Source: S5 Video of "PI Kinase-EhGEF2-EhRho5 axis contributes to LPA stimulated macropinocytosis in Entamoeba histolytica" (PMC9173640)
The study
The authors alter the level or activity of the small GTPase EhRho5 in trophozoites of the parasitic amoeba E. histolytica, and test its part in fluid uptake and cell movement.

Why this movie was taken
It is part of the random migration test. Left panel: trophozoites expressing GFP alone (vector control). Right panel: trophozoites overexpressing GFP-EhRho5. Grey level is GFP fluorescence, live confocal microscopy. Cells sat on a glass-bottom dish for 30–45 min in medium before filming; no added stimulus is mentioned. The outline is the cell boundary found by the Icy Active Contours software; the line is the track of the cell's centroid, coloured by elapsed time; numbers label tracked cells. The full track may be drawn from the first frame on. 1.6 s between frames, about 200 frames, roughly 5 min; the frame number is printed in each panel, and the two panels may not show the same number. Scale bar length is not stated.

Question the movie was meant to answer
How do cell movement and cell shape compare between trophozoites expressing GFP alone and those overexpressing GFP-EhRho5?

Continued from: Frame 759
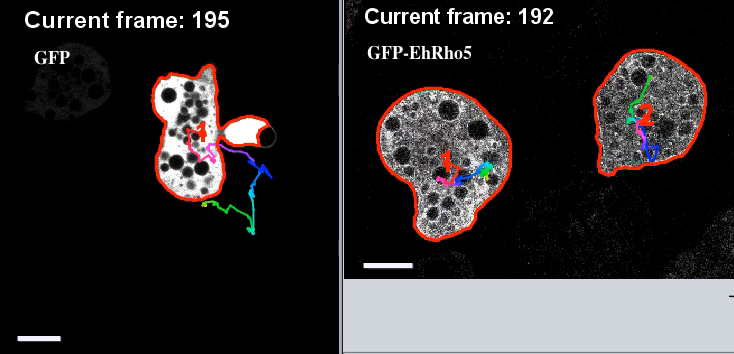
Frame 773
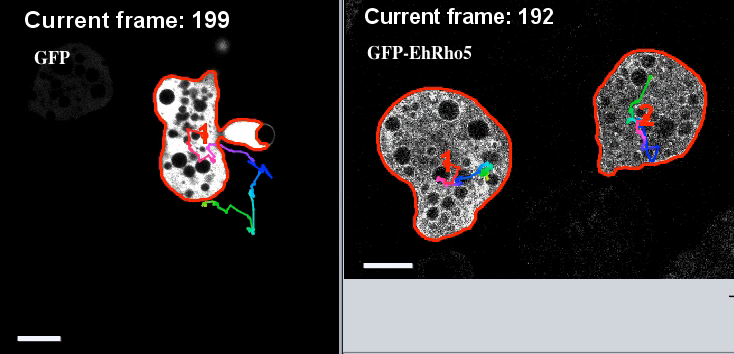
The control trophozoite ends this roughly 6 s stretch by remodelling gently rather than crawling. The pointed projection draws in slightly but steadily, while the opposite half of the body eases toward the process side. Several small vacuoles sharpen or fade there and among the crowded endoplasm, from cytoplasmic movement, focal shift or both.

The clear lobe neither grows nor fills: its single large vacuole stays and the crowded endoplasm remains outside. Its boundary with the endoplasm has now outlasted several earlier blebs that filled within seconds, so it is not yet working as a pseudopod. The long process keeps its narrow neck, and its cytosol reaches slightly further around the rimmed sphere, again favouring an enclosed vacuole.

A blurred GFP-bright spot appears beyond the pointed projection only in the last two time points and brightens between them. It resembles the blurred body that earlier proved to be this cell's own bleb, entering focus before its stalk did, so a bleb rising into the focal plane is the likeliest reading. A separate fragment is possible; no connection is seen and it cannot yet be called lasting.

GFP-EhRho5 cells stay at frame 192, so whether cell 1's narrow end follows its front remains unknown.

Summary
E. histolytica trophozoites crawl by pressurising their cytoplasm with a contractile cortex. Clear cytosol bursts into blebs, and a bleb becomes a pseudopod only if endoplasm follows and the rear is drawn in. In both strains most protrusions failed at one of these steps.

The GFP cell started with three projections, lost 30% of its section within about 3 s at 20 s, probably partly by leaving the focal plane, and reshaped largely in place until about 100 s. It then burst forward away from its long process (frames 64–71, about 102–114 s), and vacuoles filled the front by about 138 s. This axis loosened by about 163 s. The cell shifted again at about 216–250 s, then mostly remodelled in place until 318 s, keeping a narrow-necked process.

The GFP-EhRho5 cells began rounded but protruded by about 40 s and polarised by about 60 s. Both then shortened or rounded up and repeatedly raised competing lobes, some appearing within a single 1.6 s step (cell 1 at frame 97, cell 2 at 112). Cell 2 was carried nearly two scale bars from its start by about 184 s, then came part of the way back. Cell 1 polarised strongly again near the close (frames 190–192, about 304–307 s).

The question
Partly answered. Shape differs clearly: the GFP cell was lobed, with a median circularity of about 0.5, against about 0.8 for both GFP-EhRho5 cells, which stayed compact except during short-lived lobes.

Movement differs less. The drawn tracks span 3.0 scale bars for the GFP cell and 1.2 and 1.8 for the GFP-EhRho5 cells. The GFP cell ended about 1.5 bars from its start and the others at most about one, but cell 2 at its farthest (1.9 bars) went as far as the control ever did (1.6). What these two cells lack is direction that lasts, not protrusion. The GFP cell is itself a modest traveller: in the companion migration movie a wild-type cell's track spans about 7 bars and those of two EhRho5-depleted cells about 4, so both the fall with less EhRho5 and the low values here need many more cells.

The evidence is weak: one cell against two, and bars of unknown length. Outlines sometimes omit the control's process. The control's section also halves while it and a faint neighbour brighten together, so a plane or gain change is likely. EhRho5 activity was not measured. Other work describes EhRho5 as promoting both macropinocytosis and pseudopod formation (PMC11560011); unstimulated, the extra protein may be largely inactive.

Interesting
1. Bleb fate depends on endoplasmic entry. The control's front filled within seconds and advanced the cell (71–86), whereas a clear side bleb stayed empty and was withdrawn (156–172). Dismantling of the old cortex may be the deciding step. Moderately sure; image F-actin and myosin II with a membrane dye in 3D.

2. Some EhRho5 sits on vacuole membranes. Vacuoles were faintly rimmed here and clearly rimmed in the study's photobleaching movie, where a plasma-membrane rim, hidden here by the drawn outline, also shows. Some new blebs had only about half to three quarters of the endoplasm's signal (37, 183), fitting cytosol that arrives before the membranes; other lobes were bright from the start because endoplasm came with them (97). Fairly sure of the location, less of its function; overexpression can mislocalise proteins, so test with endogenous tagging.

3. The control's process often carried a dark sphere at its tip between 0 and 199, usually thinly rimmed. It may be a vacuole too large to pass the neck, anchoring a tail that also blebs; an uptake cup is less likely. Unsure whether it is one lasting sphere, since vacuoles came and went there (120–129); test with fluorescent dextran, z-stacks and laser cutting of the neck.

